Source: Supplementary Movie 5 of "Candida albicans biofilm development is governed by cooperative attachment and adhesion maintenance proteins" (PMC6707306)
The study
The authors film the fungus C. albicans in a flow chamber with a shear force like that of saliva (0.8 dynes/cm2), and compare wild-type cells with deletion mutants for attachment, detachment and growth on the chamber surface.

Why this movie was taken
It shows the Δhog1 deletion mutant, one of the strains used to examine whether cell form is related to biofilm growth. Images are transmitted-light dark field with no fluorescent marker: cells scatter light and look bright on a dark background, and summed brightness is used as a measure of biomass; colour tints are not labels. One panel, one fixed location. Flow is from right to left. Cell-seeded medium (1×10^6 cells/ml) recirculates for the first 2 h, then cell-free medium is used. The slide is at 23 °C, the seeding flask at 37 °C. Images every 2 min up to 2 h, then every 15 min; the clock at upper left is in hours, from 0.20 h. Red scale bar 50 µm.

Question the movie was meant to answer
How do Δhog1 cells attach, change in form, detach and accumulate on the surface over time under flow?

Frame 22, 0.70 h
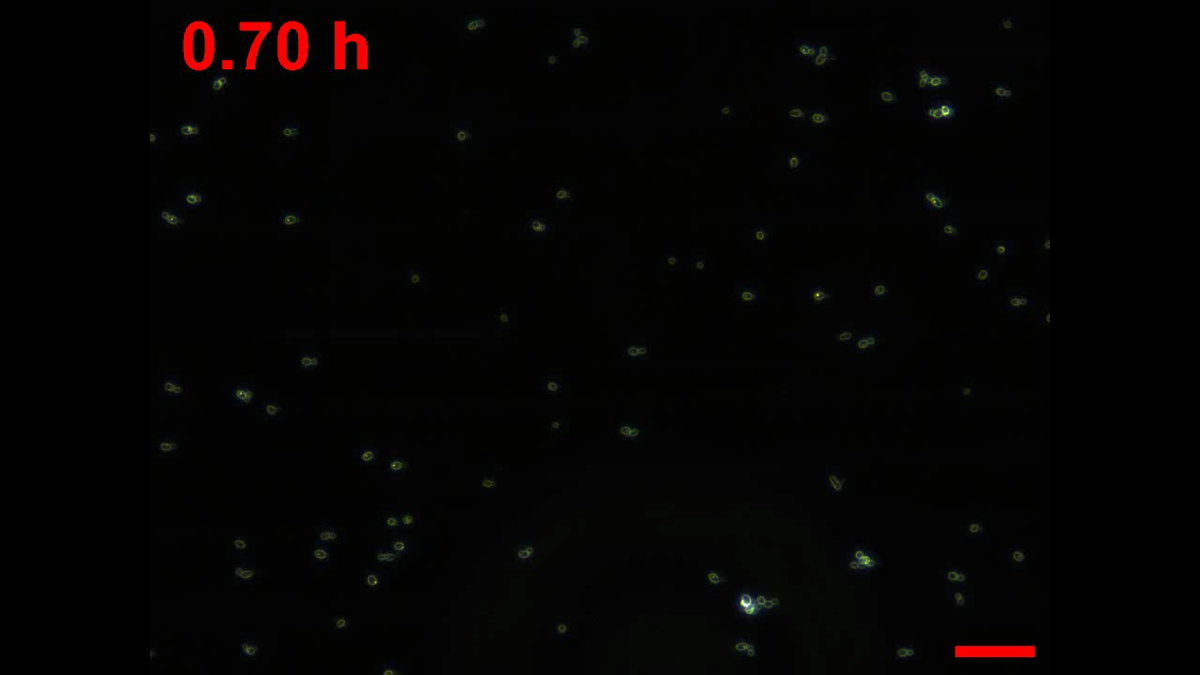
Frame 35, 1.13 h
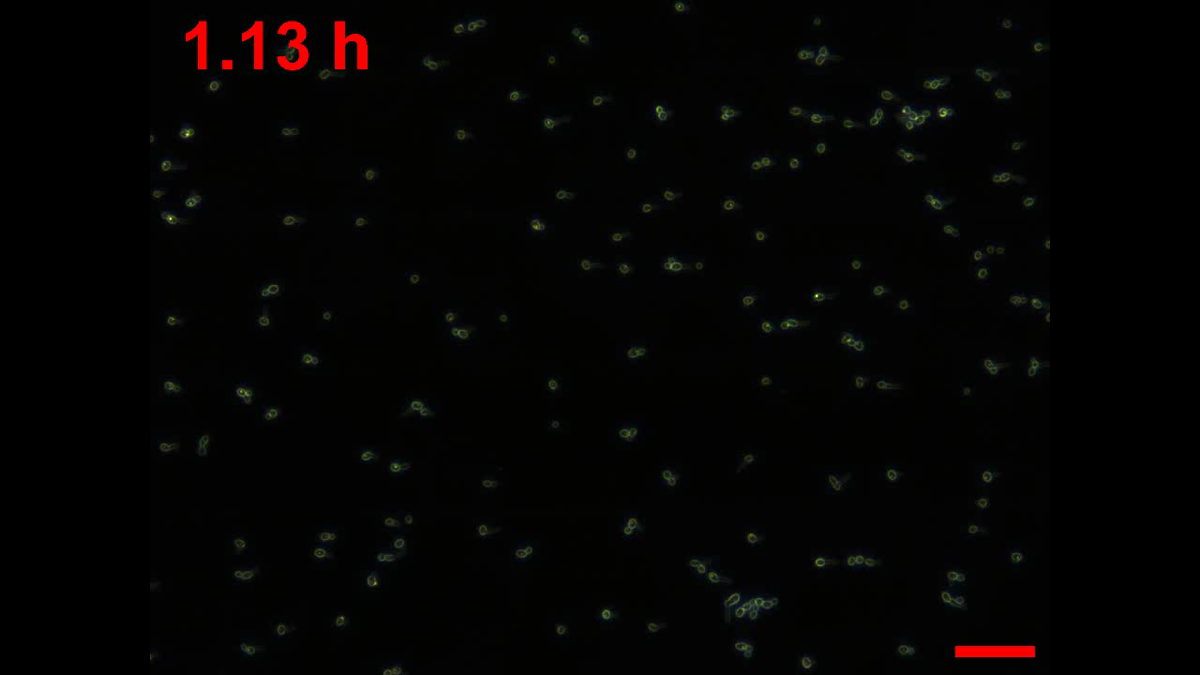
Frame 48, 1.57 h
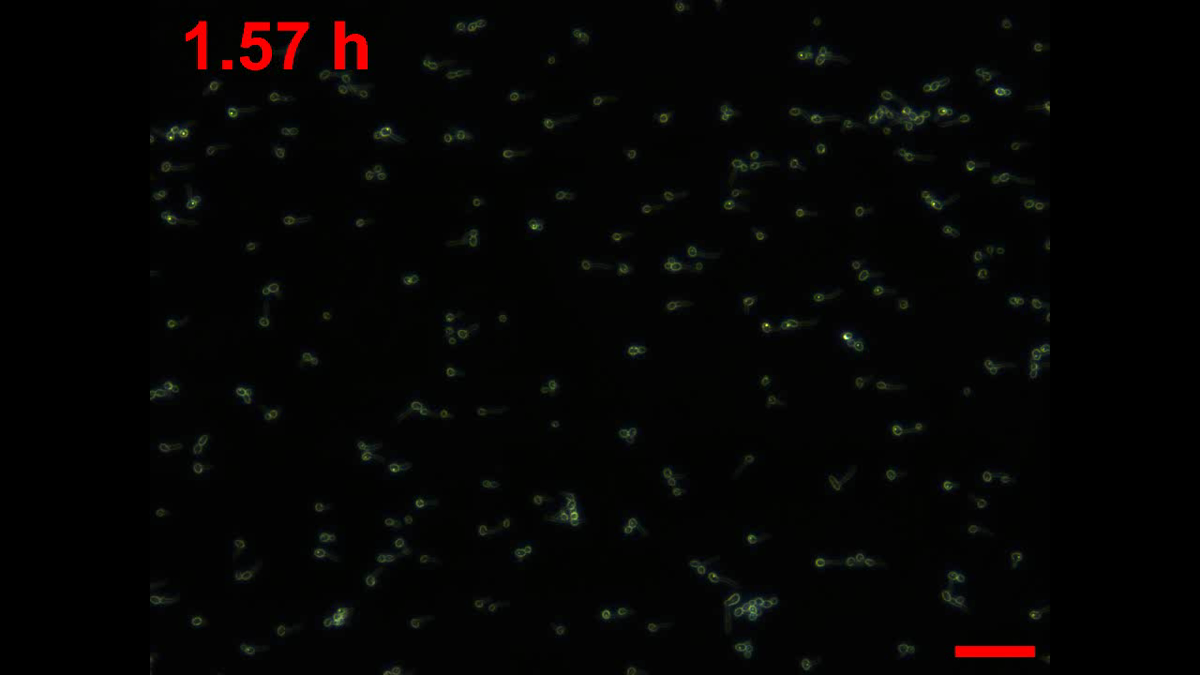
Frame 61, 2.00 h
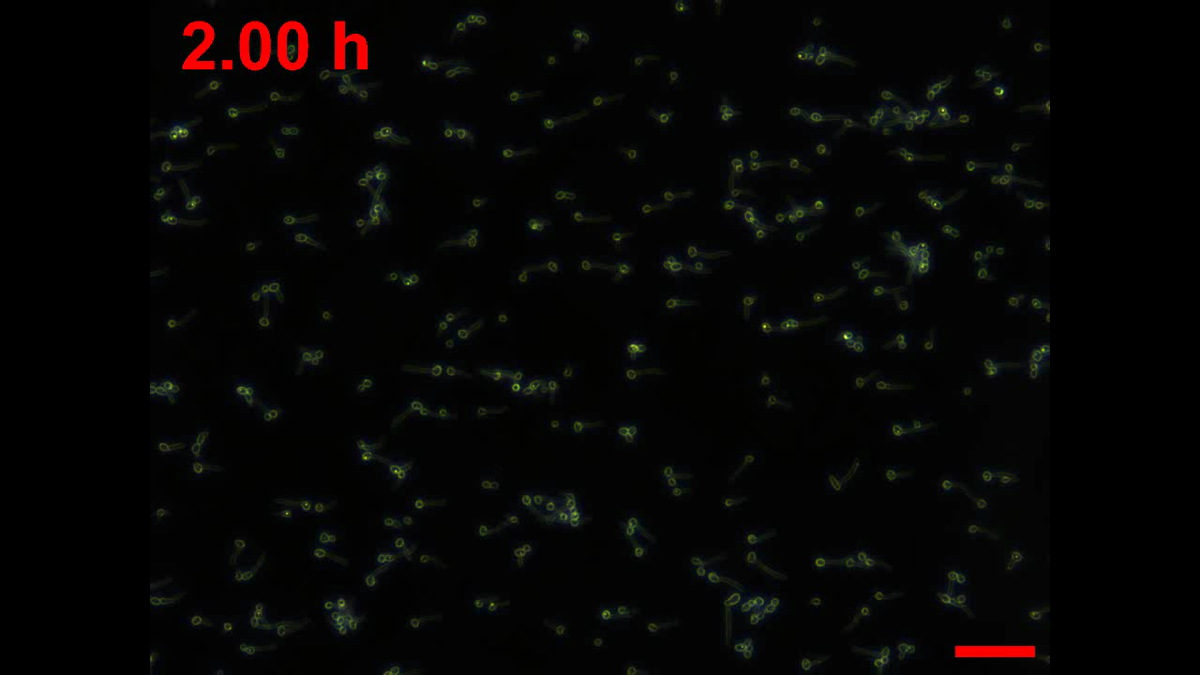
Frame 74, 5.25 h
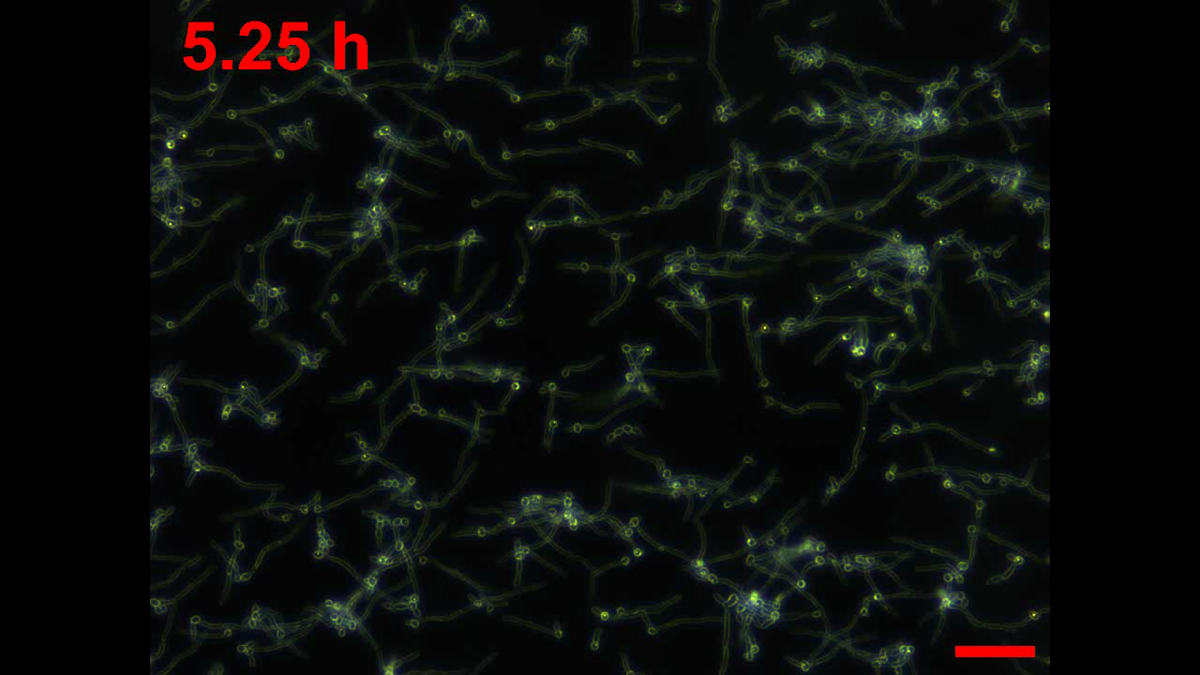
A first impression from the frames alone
Germ tubes seem biased to point upstream, against the flow. Seen: at 1.57-3.25 h many single cells carry a tube lying along the flow axis with the body downstream and the tube upstream; the later mesh runs in more directions. Some cells landed with the tube already present, but others lengthened theirs in this direction after attaching. The floc that landed by 1.80 h, with tubes mainly downstream, is an exception. Inference: either a sticky tube or tube base anchors and drag swings the body downstream like a weathervane, or polarised growth is steered by shear or by secreted factors being washed downstream. The two differ in whether bodies rotate or tips choose direction. The bias has not been measured.

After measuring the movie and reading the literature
Landed germ tubes point upstream, against flow
Candida cells that settle from flow already carrying a sprout mostly come to rest with the body downstream and the sprout pointing into the current (22 of 28 in this movie), perhaps because the sprout grips first and drag swings the body behind it; sprouts first detected on settled round cells are less biased but still lean upstream.

The first reader's impression is right. In the Δhog1 movie at 1.57 h, 44 of 50 measurable tubes lie within 45 degrees of upstream and 2 within 45 degrees of downstream; bodies trail downstream (by eye). The bias weakens to 47 of 68 at 2.00 h and 25 of 49 at 3.25 h.

What the movie cannot supply should come first. There is no flow-free or reversed-flow control and frames are 2 min apart, so no swing was seen. Pivoting cannot be separated from removal of cells that land otherwise. The linking step also broke tracks of bodies that moved over 4 px.

Separating cells by history is still informative. Of Δhog1 cells that arrived with a tube, 22 of 28 pointed upstream in the first frame they appeared; over four movies 65 of 75 did, and 4 pointed downstream. Later angles were steady in the tracks that could be followed: none of 67 changed by more than 30 degrees. Tubes first detected on round residents are less biased in Δhog1, 11 of 22 upstream. They are not random, however: over four movies 26 of 48 pointed upstream and 10 downstream, including all six in Δ/Δals1/3 and Δbcr1. Some had faint nubs earlier and some non-upstream cases were neighbours landing, so this group is contaminated both ways. A growth contribution remains open.

The best reading is that orientation is mostly set at landing, with the tube or its base caught first and drag carrying the body downstream. The orientation is seen; the anchor and the drag are inferred.

It repeats in Δsfl1, Δ/Δals1/3 and Δbcr1, one movie each. Δ/Δals1/3 is cleanest, 31 of 32 upstream at 2 h, so Als1 and Als3 are not required there. My first report misnamed the Δbcr1 movie as rapamycin and the Δefg1 movie as Δywp1; this is corrected here.

The flow sign rests on the legends. Figures print the arrow the other way, but Fig 2a shows bodies right and tubes left, the same relation. Slips of attached cells late in three other movies agree, 19 left to 4 right overall, but this movie gave 0 to 1 then, and the attachment phase was balanced, 9 to 8.

The source text searched and Figs 2, 3 and 6 do not discuss the polarity, though images show it. The nearest paper opened, from the same group, describes rolling angles and leaves their role in attachment undetermined. I found no report in Candida in a limited search. Fast imaging of landings would decide.

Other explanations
1) Steered growth, or emergence site fixed relative to flow, contributing besides landing: about 0.2. For: 26 up/10 down among 48 emergent tubes (Δhog1 11/6 of 22). Against: cannot explain landers already up, and weaker than in landers. My earlier statement that emergent tubes were near even, and this rival rejected, was wrong. 2) Selective retention (cells landing otherwise are removed within 2 min): about 0.15; not separable from pivoting here. 3) Passive alignment of a long object: predicts an axis, not 65 up against 4 down; unlikely alone, below 0.02. 4) Wrong flow sign: about 0.03. Legends say right to left, figures print a rightward arrow; but in Fig 2a Δals1/3 bodies lie right and tubes left, the same relation to flow. Pixel checks are mixed. 5) Segmentation or drift artefact: below 0.02, the bias is plain by eye.

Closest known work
PMC5715965 (passages opened), nearest: same flow system, Δhog1 included; germinated cells roll mostly with long axis perpendicular to flow, sometimes otherwise, and the role in attachment could not be determined; Δhog1 said to attach mainly as yeast. Left as new: the upstream polarity at rest, its count, and landers against emergent tubes. Its figures and videos were not viewed. PMC13055298 (opened by word search, a check, no match): shear and fungal adhesion. Abstracts only: PMC7595616, germinated cells adhere up to 56.8-fold more strongly than yeast to catheter tubing; PMC6581867, Caulobacter pili reorient cells to upright after contact under flow, related but not upstream polarity; PMC11288418, hyphal chemotropism.

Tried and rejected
Measurements against or weak: Δsfl1 at frame 66 had 18 lateral of 37, and under the first threshold setting only 2 up/2 down of 16 (setting poor for that movie). Δbcr1 at frame 30 had 3 up/2 lateral/2 down, and at frame 66 8 down of 35. Emergent tubes lean up (26/48). Flow-sense tests in the attachment phase were uninformative. The reader's 'upstream upper half' and the 1.80 h floc exception were not measured. One-body filtering excludes clusters, so the result applies to isolated cells; some two-cell objects passed the filter.

